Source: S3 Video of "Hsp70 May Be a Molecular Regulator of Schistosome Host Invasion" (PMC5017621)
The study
The authors treat free-swimming Schistosoma mansoni cercariae (NMRI strain, shed from infected snails) with host stimuli or with small molecules, including modulators of heat shock protein 70 (Hsp70), and film their behaviour.

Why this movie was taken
It compares a host stimulus (human skin lipid), PES (2-phenylethynesulfonamide, which binds Hsp70) and the two together with a filtered-water control. Four labelled panels: water (top left), skin lipid (top right), skin lipid / 250 µM PES (bottom left), 250 µM PES (bottom right). Transmitted light, 40× view, no fluorescent marker. The focus is on the bottom of the culture well; animals higher in the water are blurred or out of view, so the number seen is not the number added (about 500 or 1,000 per well). Black title cards give time after treatment; clips are from about 10 min and 1 h, not one continuous recording. Clips were captured at 60 frames per second; playback speed in the file is not stated. No scale bar is given.

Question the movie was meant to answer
How do the position, movement and shape of cercariae at the well bottom compare between the four treatments at each time?

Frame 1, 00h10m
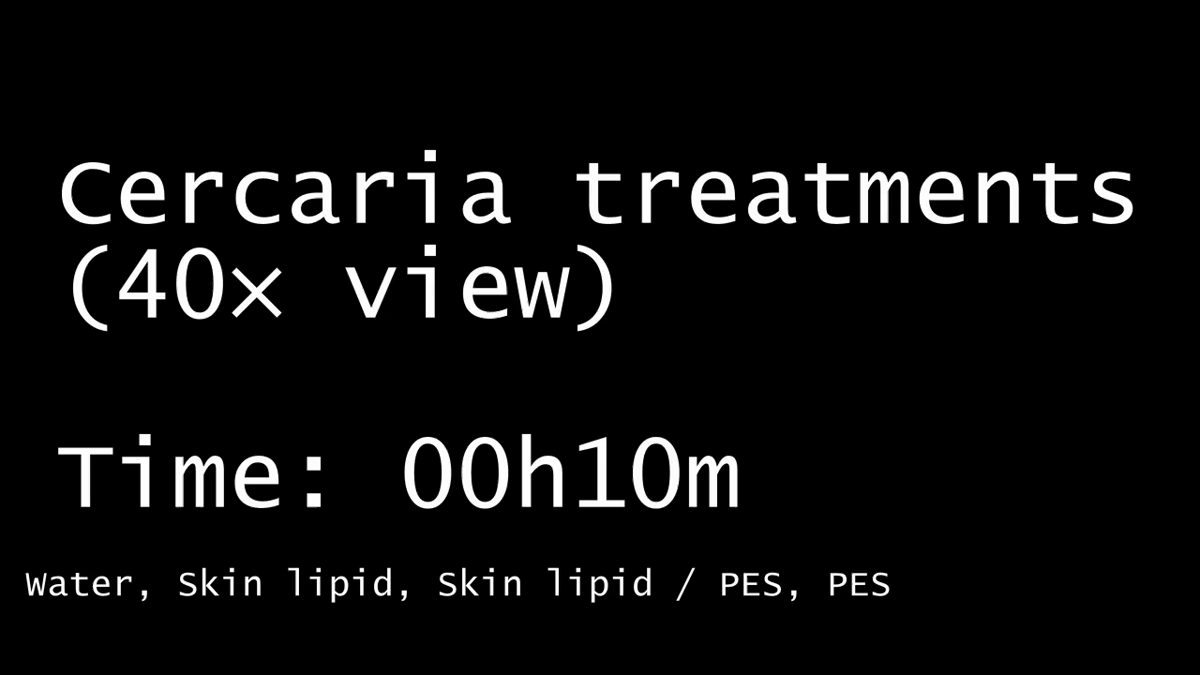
The Schistosoma mansoni cercaria is a short-lived, non-feeding larva with one task: to find and enter mammalian skin before its glycogen runs out, usually within a day or so. Its head bears an oral sucker, a ventral sucker (acetabulum) and large acetabular glands loaded with proteases and mucus, while a muscular, forked tail drives swimming. In water, cercariae are known to alternate tail-first bursts of swimming with passive sinking, which keeps them in the water column. Skin fatty acids such as linoleic acid switch them to attachment, creeping on the suckers, gland secretion and tail shedding, the start of transformation into the schistosomulum.

The experiment asks whether Hsp70 takes part in that switch. PES binds Hsp70 and disturbs its work with client proteins and co-chaperones, so it might block the response to lipid, imitate it or simply harm the larva; giving each agent alone and both together, against water, helps separate these. Because the focus lies on the well bottom, animals gathering there may be attaching, creeping or just sinking, and only movement and shape can tell which.

The card places the coming clips about 10 minutes after treatment, but no larva is visible yet, so their state cannot be judged.

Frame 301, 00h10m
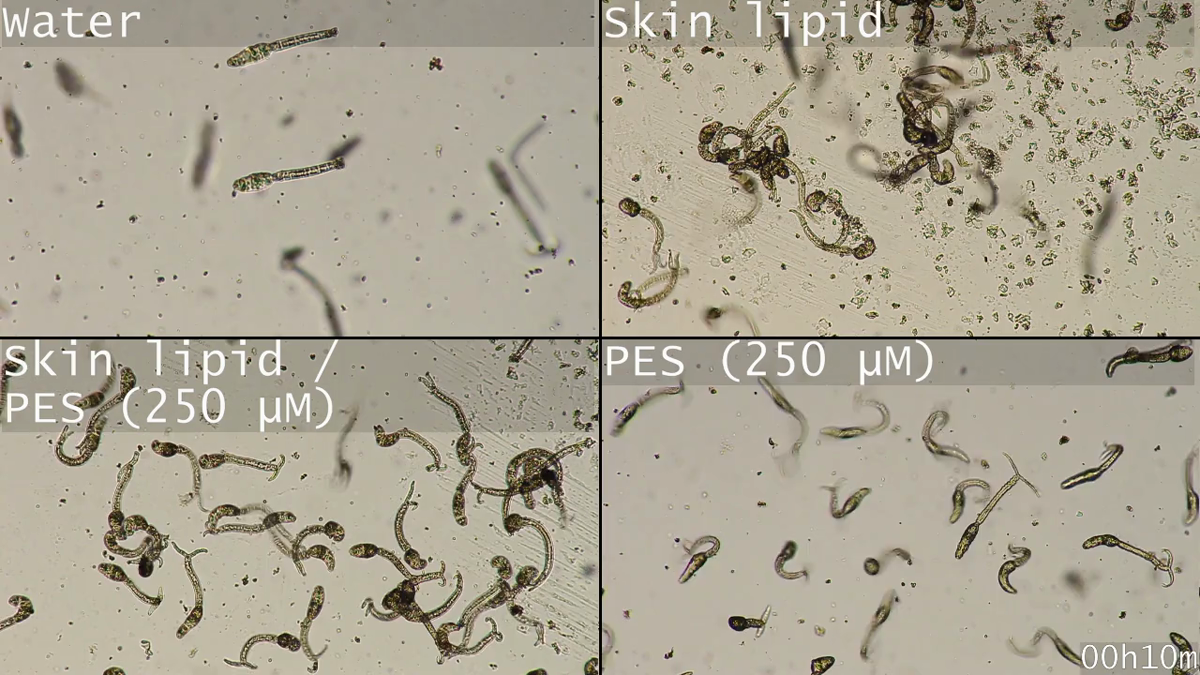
Ten minutes in, the four treatments have already put the larvae in different states. In water, cercariae keep the free-swimming form: few lie at the bottom, bodies and tails are extended and nearly straight, and most are blurred because they hang above the focal plane. With skin lipid, larvae gather at the bottom in tangles, with rounded, contracted bodies and bent tails, among scattered particles that are probably lipid. This fits the switch to attachment; suckers and sticky gland mucus may hold the tangles together, though secretion is not visible.

PES does not prevent this settling: with lipid plus PES, many contracted larvae lie at the bottom, some clustered. PES alone also brings many down, but they stay separate, with curved bodies or tails. PES may therefore trigger part of the response or impair swimming. Most tails are still attached, so transformation is at most beginning. A single still cannot separate creeping from paralysis, and loading may differ between wells.

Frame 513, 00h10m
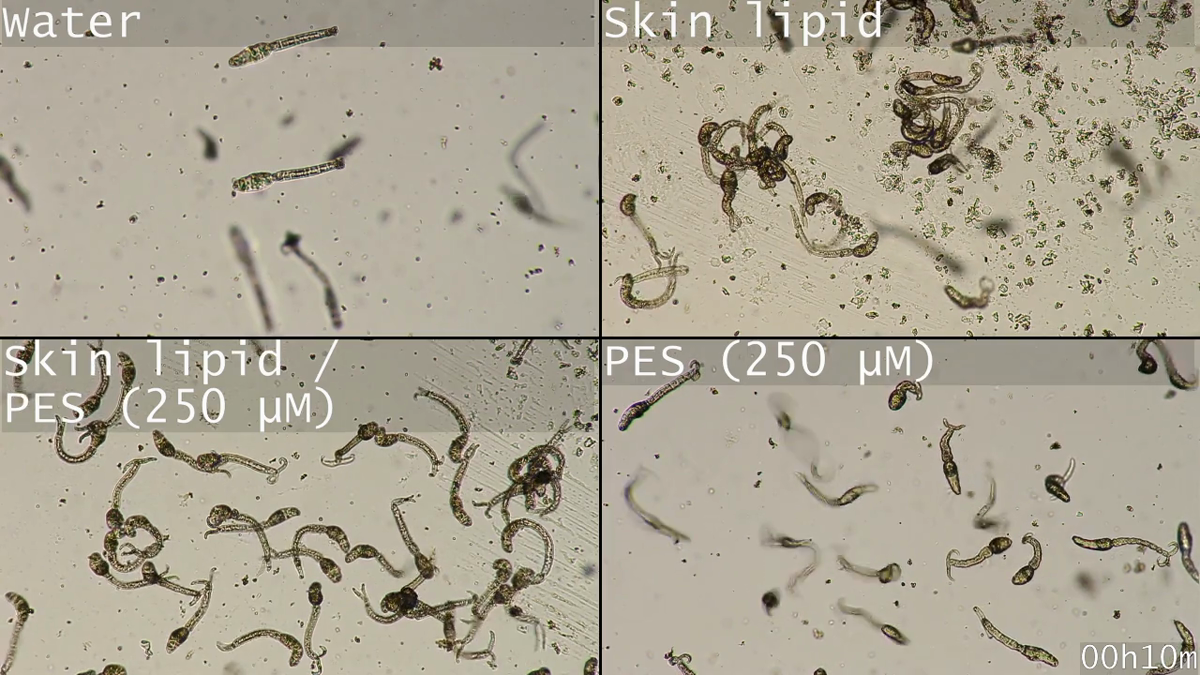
Movement now separates the treatments more clearly than position. In water, larvae mostly rest: the two in focus keep the same straight pose, while a blurred one swims in and stops. This is the energy-saving pause between swimming bursts, which spares glycogen.

Under skin lipid, the tangled larvae stay anchored but bend and re-coil, so they are alive and probably held by suckers or mucus, while others still swim rapidly past. With lipid plus PES, larvae bend and shift slightly but most keep their places, and few swim through; lipid-driven attachment probably persists, though weakened swimming could look similar.

PES alone makes larvae restless. They keep changing place near the bottom with tails blurred by beating, and one that stops alternately shortens and stretches its body, as in creeping or probing. General paralysis, which I left open earlier, is therefore ruled out here at 10 minutes. Hsp70 binding might trigger this activity, but chemical irritation could too. No tail is seen to detach.

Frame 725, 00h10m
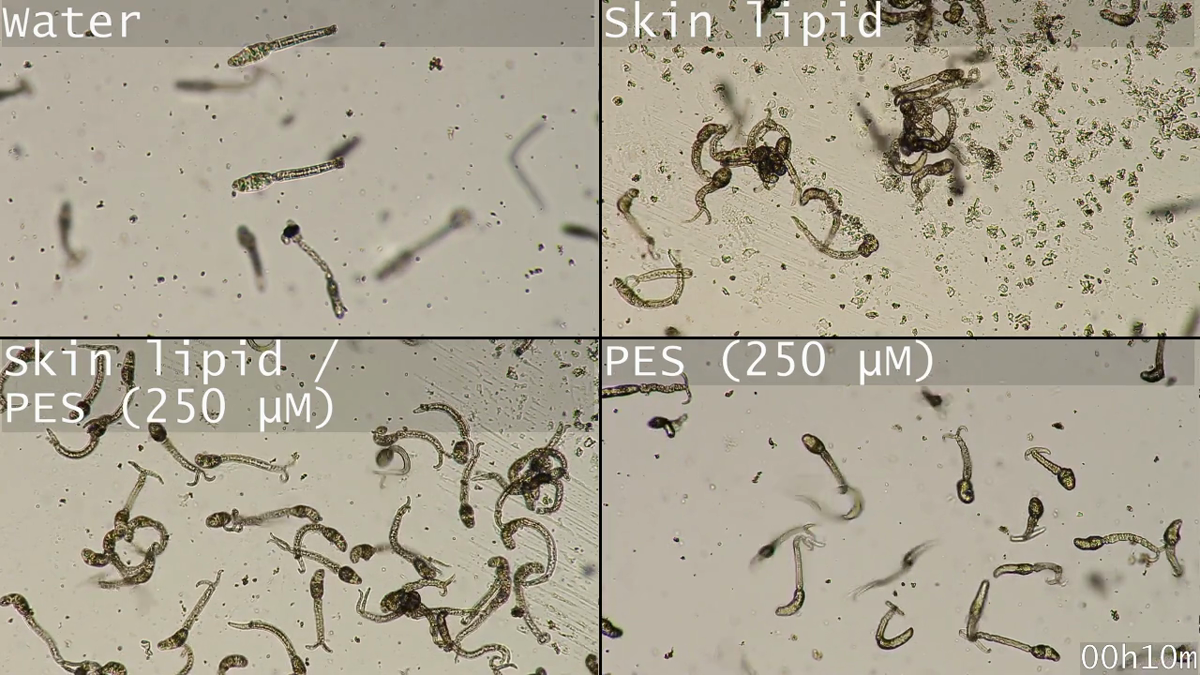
The treatments still differ mainly in how the larvae use their muscles. In water, one in-focus larva keeps its tail still while its body shortens into a ball and slowly stretches out again; its neighbour does not move. In other work, resting S. mansoni cercariae are described as immobile with occasional elongation of the head (PMC9495596), so this is a normal rest. Another larva comes gradually into focus without beating, probably sinking to the bottom, and several blurred swimmers arrive late in the interval and stop. Activity therefore comes in bursts around long rests.

Under skin lipid, larvae at the tangle's edge reach out, straighten and coil back without leaving. They can drive their body and tail muscles but remain held, by suckers, mucus or simple entanglement. With lipid plus PES, most larvae again bend in place, although an occasional tail beats fast enough to blur, so some can still beat strongly.

PES-alone larvae alternate vigorous tail beating with short pauses and keep rearranging, yet many remain near the bottom. One pivots almost on the spot before swimming off. Their beating probably gives poor lift, or the body keeps gripping or probing the bottom; a direct effect through Hsp70 remains unproven. I see no tail detach.

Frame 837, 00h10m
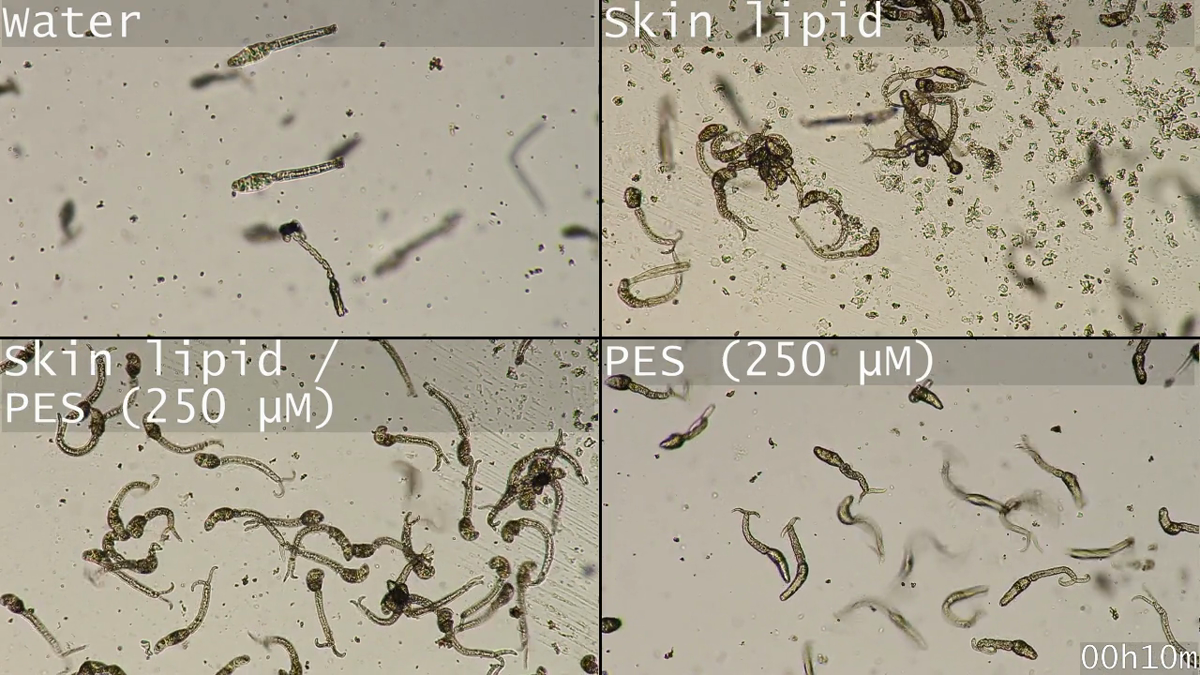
Adding lipid seems to calm the agitation seen with PES alone. With both agents, most larvae keep their places and only bend, though one ring-like group loosens as its members uncurl and a few still loop through with beating tails. With PES alone, larvae keep lashing and changing place. One cycles from pause to lash to pause and back while its head hardly moves and its body goes from compact to stretched. The head is probably gripping or probing the bottom between tail bouts, although poorly directed swimming could look similar. Lipid may override the irritation by driving attachment, or lipid particles may take up some PES and lower its effective dose; this movie cannot tell which.

Under lipid alone, the tangled larvae re-coil but stay held, while swimmers cross the particle-strewn area. Some pass on, but one stops and straightens beside a tangle, and another, already resting there, stays put. Out-of-focus larvae in this well can therefore still pause as water larvae do. Responses within one well differ, perhaps because not all larvae have met enough lipid. Water larvae mostly rest, with one blurred animal changing place. No tail visibly detaches.

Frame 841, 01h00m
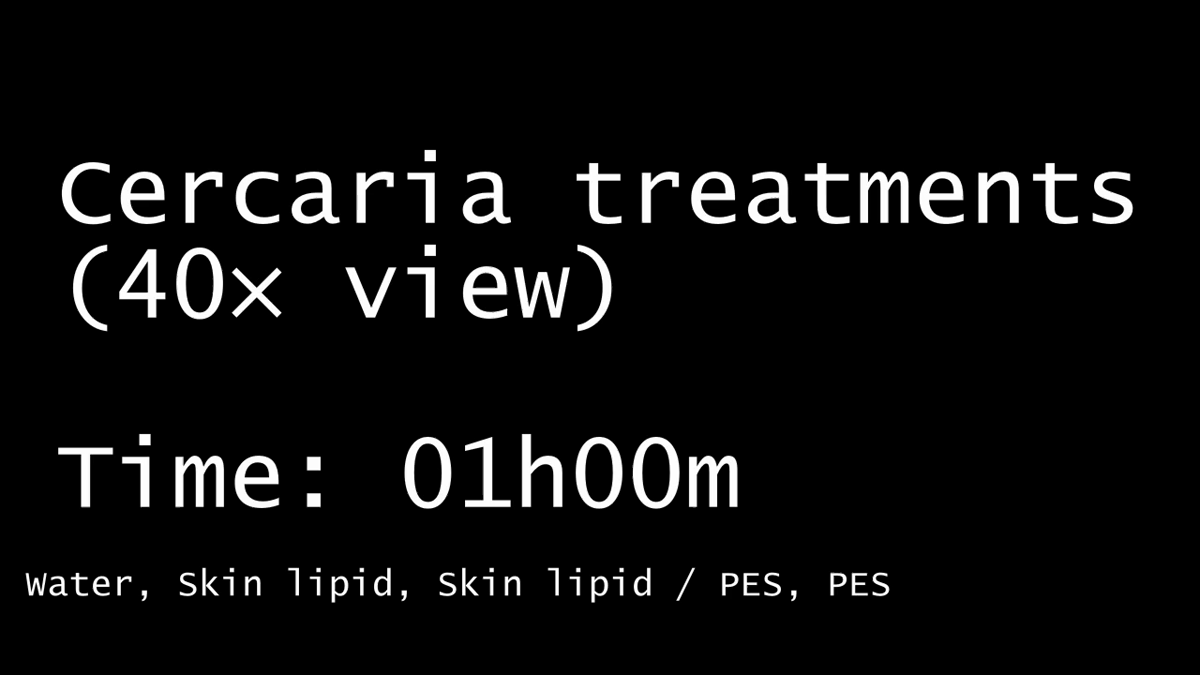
The larvae go unobserved for about 50 minutes here: the card moves the experiment to one hour after treatment and shows no animal, so nothing can be said yet about what they did in between. When last seen, water larvae were mostly straight, lipid larvae were tangled, lipid-plus-PES larvae were bent but mostly staying in place, and PES-alone larvae were still lashing.

An hour is long enough to test the earlier guesses. In other work, cercariae committed to transformation empty their acetabular glands, shed tails and lose tolerance of fresh water. If PES imitates the host signal, its larvae should creep as tailless bodies; if it mainly irritates or poisons them, early lashing should give way to weak twitching or stillness, with tails perhaps still attached. Lipid-only larvae will show whether attachment lasts, and water larvae whether resting and swimming continue without treatment.

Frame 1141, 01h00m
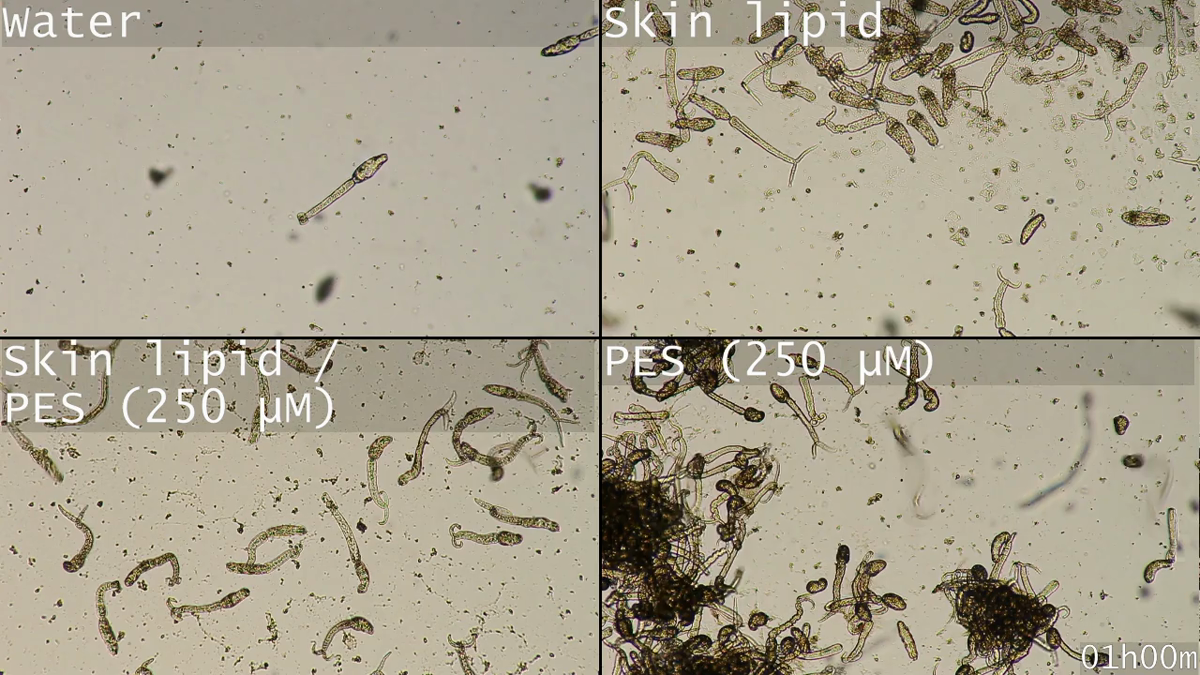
By one hour, skin lipid has pushed many larvae into transformation: short oval bodies without tails lie beside separate forked tails. Tail loss frees the body for creeping and skin entry, so the lipid effect was not merely temporary clinging. Water larvae keep their tails and straight resting form, with few at the bottom, so time alone does not explain this.

PES-alone larvae, separate at 10 minutes, now form dense mats of bodies and tails. Sticky acetabular secretion may bind them, although their earlier lashing could also have entangled them. Some have lost their tails: at least four compact or slender bodies without tails lie clear of the mats, and several forked tails have no body. Many others are contracted and still tailed. PES alone can therefore be followed by tail loss too, so it may trigger part of the host response, or stress the larvae enough to shed.

With both agents, larvae lie scattered and bent, and every larva seen whole has its tail. PES may therefore block lipid-induced tail loss, lipid may hold back that seen with PES, or the combination may have disabled the larvae. Movement is needed to distinguish these, and shared loading or field differences could affect the apparent crowding.

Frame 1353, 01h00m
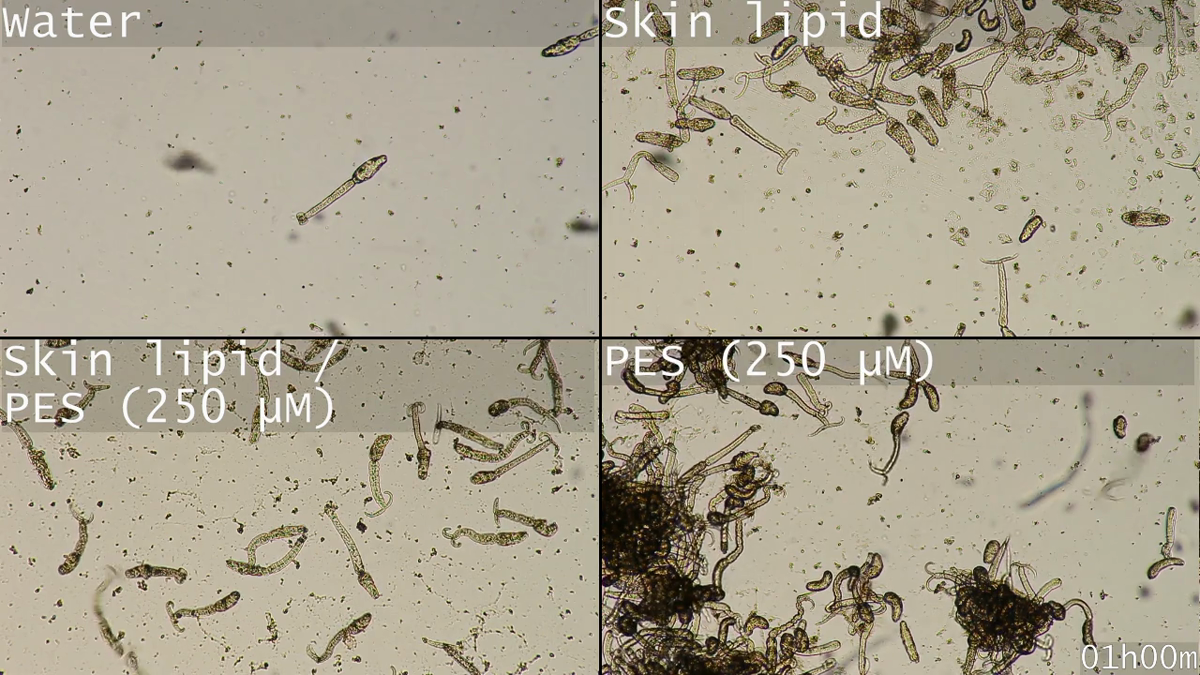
After an hour, PES-alone larvae are still strongly active, with or without tails, so the early lashing has not given way to stillness. One free larva alternates lashing with pauses near the same spot, its tail attached and its body now stretched, now compact. Beside it a tailless body keeps kinking, stretching to over one and a half times its shortest length and balling up again, without travelling. Another does the same next to its probable cast tail. At the mats' edges, heads project outward and repeatedly lengthen and shorten while the tail ends stay caught. Muscles and nerves therefore still work; sticky secretion or tangled tails probably holds the mats, though their dark interiors may hide dead larvae.

Larvae given both agents also bend and change place, less actively than at 10 minutes, and blurred swimmers cross between them. This weakens my suggestion that the combination disabled them. They keep their tails while able to move, which fits each agent interfering with the tail loss seen with the other.

Under lipid, tailless bodies fall into two states. Most are granular and motionless, perhaps dead or dying: in other work, larvae that shed their glycocalyx become vulnerable to osmotic stress (PMC3166049). A few smooth, dark-edged ones bend, stretch and re-coil. Some attached tails still bend. Water larvae in focus rest as blurred swimmers move above. No tail visibly detaches.

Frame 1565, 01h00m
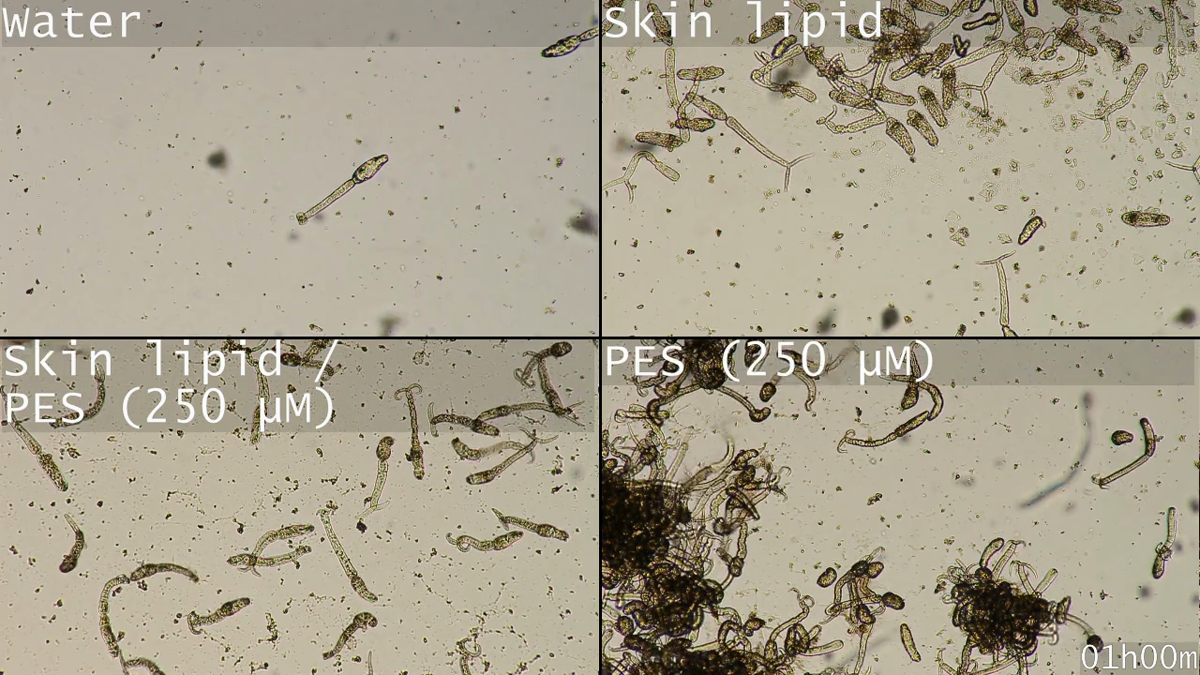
PES-alone larvae remain energetic, and the mats hold them in more than one orientation. I earlier described only heads reaching out from caught tails, but at one mat edge forked tails now project outward and lash repeatedly without pulling free. Some larvae may therefore be held at the head end, as gland mucus or suckers would do, though entangled bodies could look similar. Beside the upper mat, a tailed larva lashes across a loose tail that already lay there and swings it round. Between beats its own tail is still joined to its compact body, so no shedding is seen. Already tailless bodies stay alive: one stretches and balls up repeatedly and shifts about half a body length, perhaps nudged by a neighbour's tail. Tail loss without lipid therefore does not mean death.

Larvae given both agents keep bending and shifting with tails attached; one blurred swimmer comes to rest beside another. Under lipid, most tailless bodies stay motionless, but among the cluster one dark-edged body stretches to about twice its contracted length, bends and re-coils, and another reaches toward it. This is probing rather than clear creeping, since the measured body moves only about a quarter of its contracted length. One attached tail spreads its fork and swimmers pass above. In-focus water larvae simply rest, so the lashing is not general at this age.

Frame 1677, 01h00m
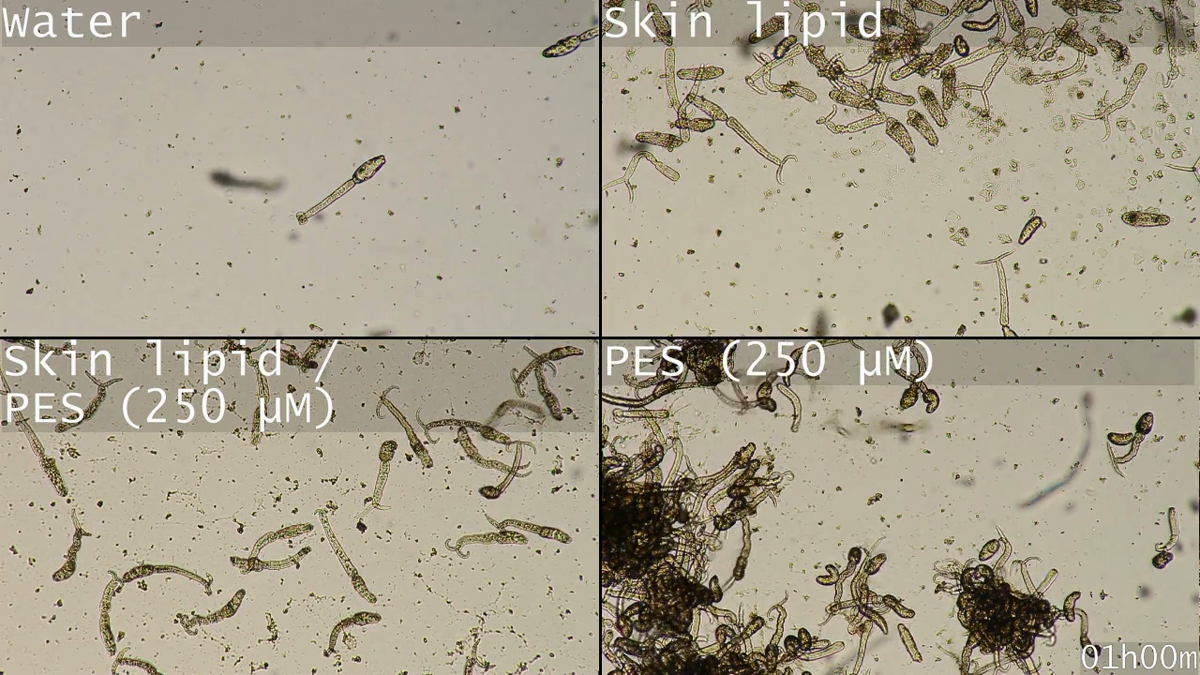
Water larvae still rest and move in bouts. One out-of-focus larva stays for much of the interval as a compact spot, then abruptly turns through several directions and ends with its full length in view. It was probably resting vertically, seen end-on, before a swimming burst tipped it over; cercariae are known to hang like this while sinking. The in-focus larva stays straight and still.

PES-alone larvae keep contracting. A tailed larva beneath the upper mat balls up its body while its tail hardly moves, stretches again, then suddenly bends its tail and starts lashing. Body and tail muscles can therefore act separately, and pauses can give way abruptly to beats. At the mat edge one head swings while its other end stays caught. Another free larva lashes from a compact body beside a tailless one, which keeps changing shape. The tailless bodies, round or slender, do not clearly creep; they have lost the tail, but whether they complete transformation is not shown.

With both agents, one larva lashes and reorients while another slowly lengthens, tails attached; this again fits blocked tail loss rather than paralysis. Most lipid-treated tailless bodies remain in place, the granular ones unmoving, while the dark-edged ones still bend.

